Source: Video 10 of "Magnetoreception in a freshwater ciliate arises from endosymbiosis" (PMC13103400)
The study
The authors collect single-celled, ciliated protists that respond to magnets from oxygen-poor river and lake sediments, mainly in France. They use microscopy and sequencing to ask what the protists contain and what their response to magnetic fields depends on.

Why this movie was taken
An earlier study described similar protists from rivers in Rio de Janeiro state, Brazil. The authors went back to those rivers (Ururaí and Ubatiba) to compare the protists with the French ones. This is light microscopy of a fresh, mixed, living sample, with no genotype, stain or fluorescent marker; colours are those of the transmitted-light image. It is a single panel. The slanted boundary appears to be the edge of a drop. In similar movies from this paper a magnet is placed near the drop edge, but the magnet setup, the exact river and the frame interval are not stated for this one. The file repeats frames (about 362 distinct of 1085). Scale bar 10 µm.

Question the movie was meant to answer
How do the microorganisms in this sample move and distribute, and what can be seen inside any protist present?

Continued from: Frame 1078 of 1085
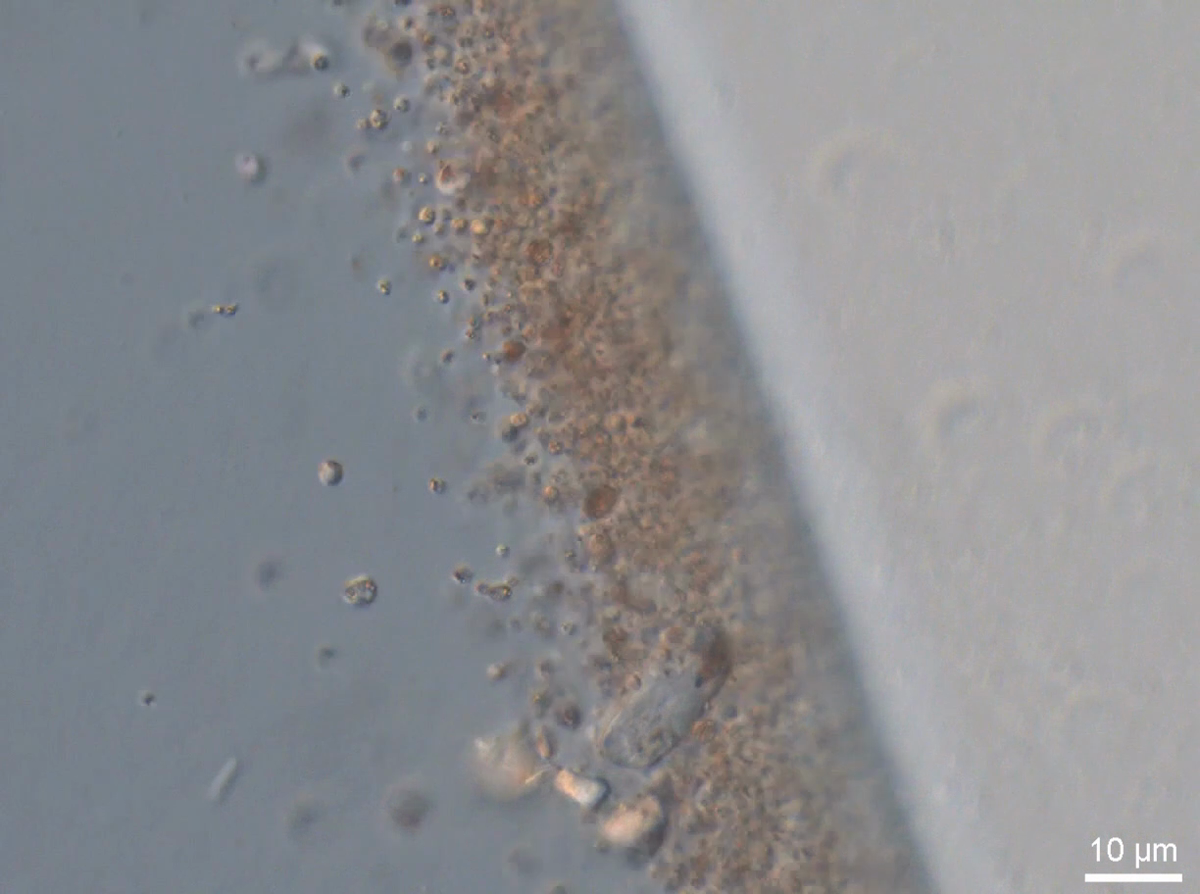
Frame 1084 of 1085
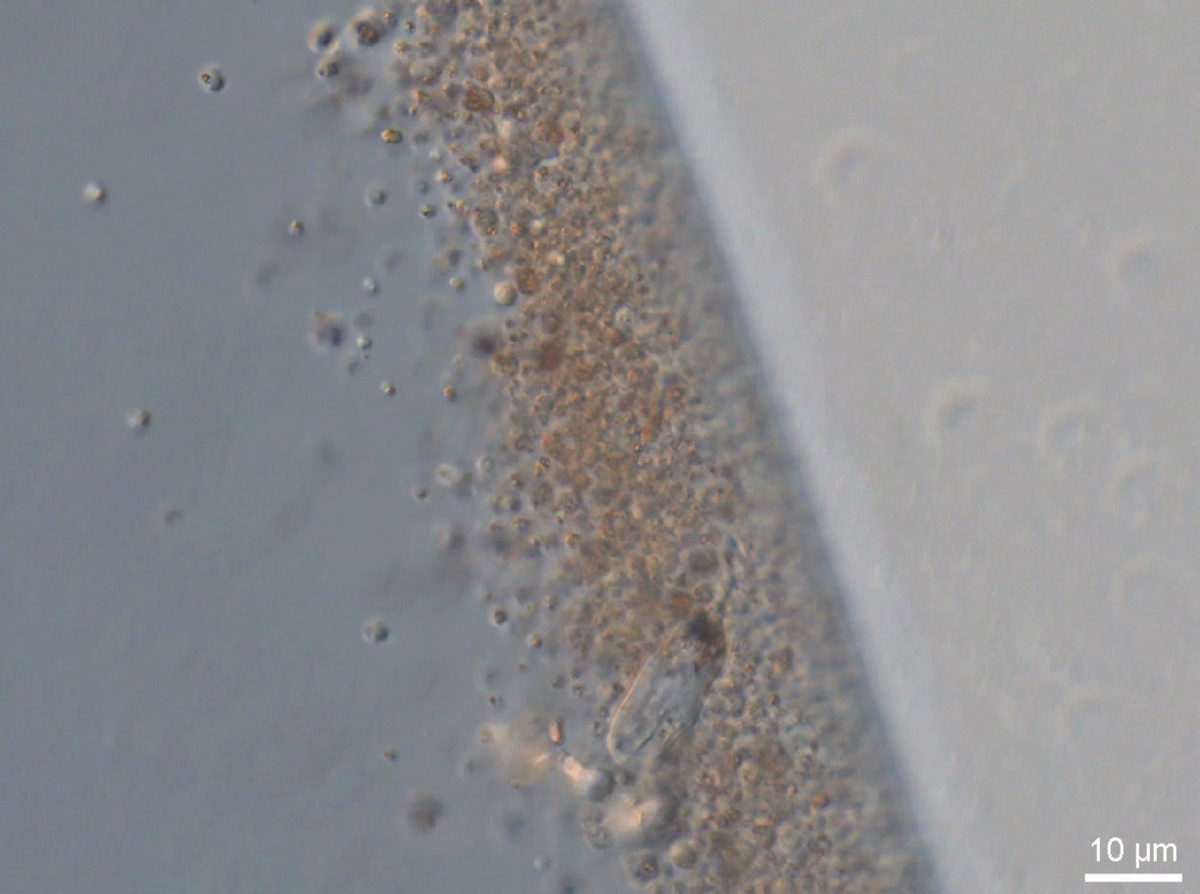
The protist ends the movie still parked among the bacteria, its axis turned a further 10° or so to about 35–40° from perpendicular to the drop margin. Most of that apparent turn comes with an abrupt last change of focus, so part may be a different optical slice. The cell drifts off its earlier heading without leaving, which suits weak torque, ciliary bursts or jostling better than firm magnetic hold.

In the final plane, the nearly black polar mass, with a brownish fringe, is sharp together with the bacteria beside it while the grains blur, again supporting a dark pole nearer the margin bacteria's level. Lengthwise lines and granules show in the pale body; whether they are ciliary rows remains undecided.

The band keeps its width. The open-water cells differ abruptly in the last view, so settled bodies lost there may simply be out of focus, and their swimming cannot be judged from it.

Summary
In known magnetotactic bacteria, magnetosome chains passively align the cell, flagella drive it, and oxygen sensing helps direct it. Such swimmers would pile up where field lines meet a drop's edge. Here the crowd had already formed by frame 1, and at matched focus its width, about 25 µm, never changed, so the movie shows a maintained accumulation rather than its formation. Focusing through it (sharp at 311, 640 and 960) revealed packed round cells, with only small ones in the outermost few micrometres, probably because the drop thins there. Individuals in open water changed position with no common heading toward or away from the margin, while some granular bodies stayed settled.

One probable protist, about 17 × 8 µm and marked by the authors' arrowhead (190, 943), remained in the band. It carried a nearly black mass at the pole nearer the margin, and turned repeatedly. Its axis lay about 35–40° from perpendicular to the margin by 190, swung to about square around 350–377, was back near 35° by 640, swung about 50° late in 775–859, wobbled about perpendicular through 943, paused until 1006, then drifted to about 35° by 1084. It never visibly swam away. Times are frame numbers because the interval is unknown.

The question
The movie answers this partly. Distribution is clear: bacteria-sized cells concentrate along the drop margin and thin sharply into open water (1, 448, 943). Movement is less clear, because refocusing mimics arrivals and departures; the best-followed cell moved about 10 µm away from the band (1006–1078). The protist turned in place, most clearly between 825 and 859. Inside it, a dark polar mass travels with the body, beside a compartment bounded by a thin dark line (509–711), bright or faceted refractile pieces (349–367, 898) and pale, finely granular cytoplasm. The mass could be ingested magnetic bacteria, crystals or a mineral grain. Cilia and magnetosomes are unresolved, and without a known or changing field, magnetic behaviour is not demonstrated. In the study's French videos, by contrast, many protists about 30 µm long swim back and forth along field lines.

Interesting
1. The protist keeps its dark mass at one pole, toward the margin, despite turning through some 50°. In a French cell from the same study (Supplementary Video 5), a cluster of contrasted granules fills the anterior pole and thin dark lines lie behind it, so the layout here is similar and the dark pole may be the front. This could be a passive compass, or simply a food vacuole in a trapped cell. I am confident of the polar position, but not of its function. Rotating the field, then examining the same cell by electron microscopy with iron mapping, would test this.

2. Only small cells, about 1–1.5 µm, occupy the outermost few micrometres, while 3 µm cells begin about 5 µm in (311, 640, 981); small cells continue deeper too. Exclusion by a thinning water wedge is likely; different swimming speeds or oxygen preferences are possible. Confidence is moderate. Varying the drop's edge shape, field and oxygen separately, with depth-resolved imaging, would separate these.

3. Granule-packed bodies about 3–5 µm across persist among the smaller cells and in open water (448, 943). They could be storage-rich bacteria, compact cell clusters or small protists; confidence in any identity is low. Raman spectroscopy for sulfur or polyphosphate, DNA staining and single-cell sequencing would distinguish them.

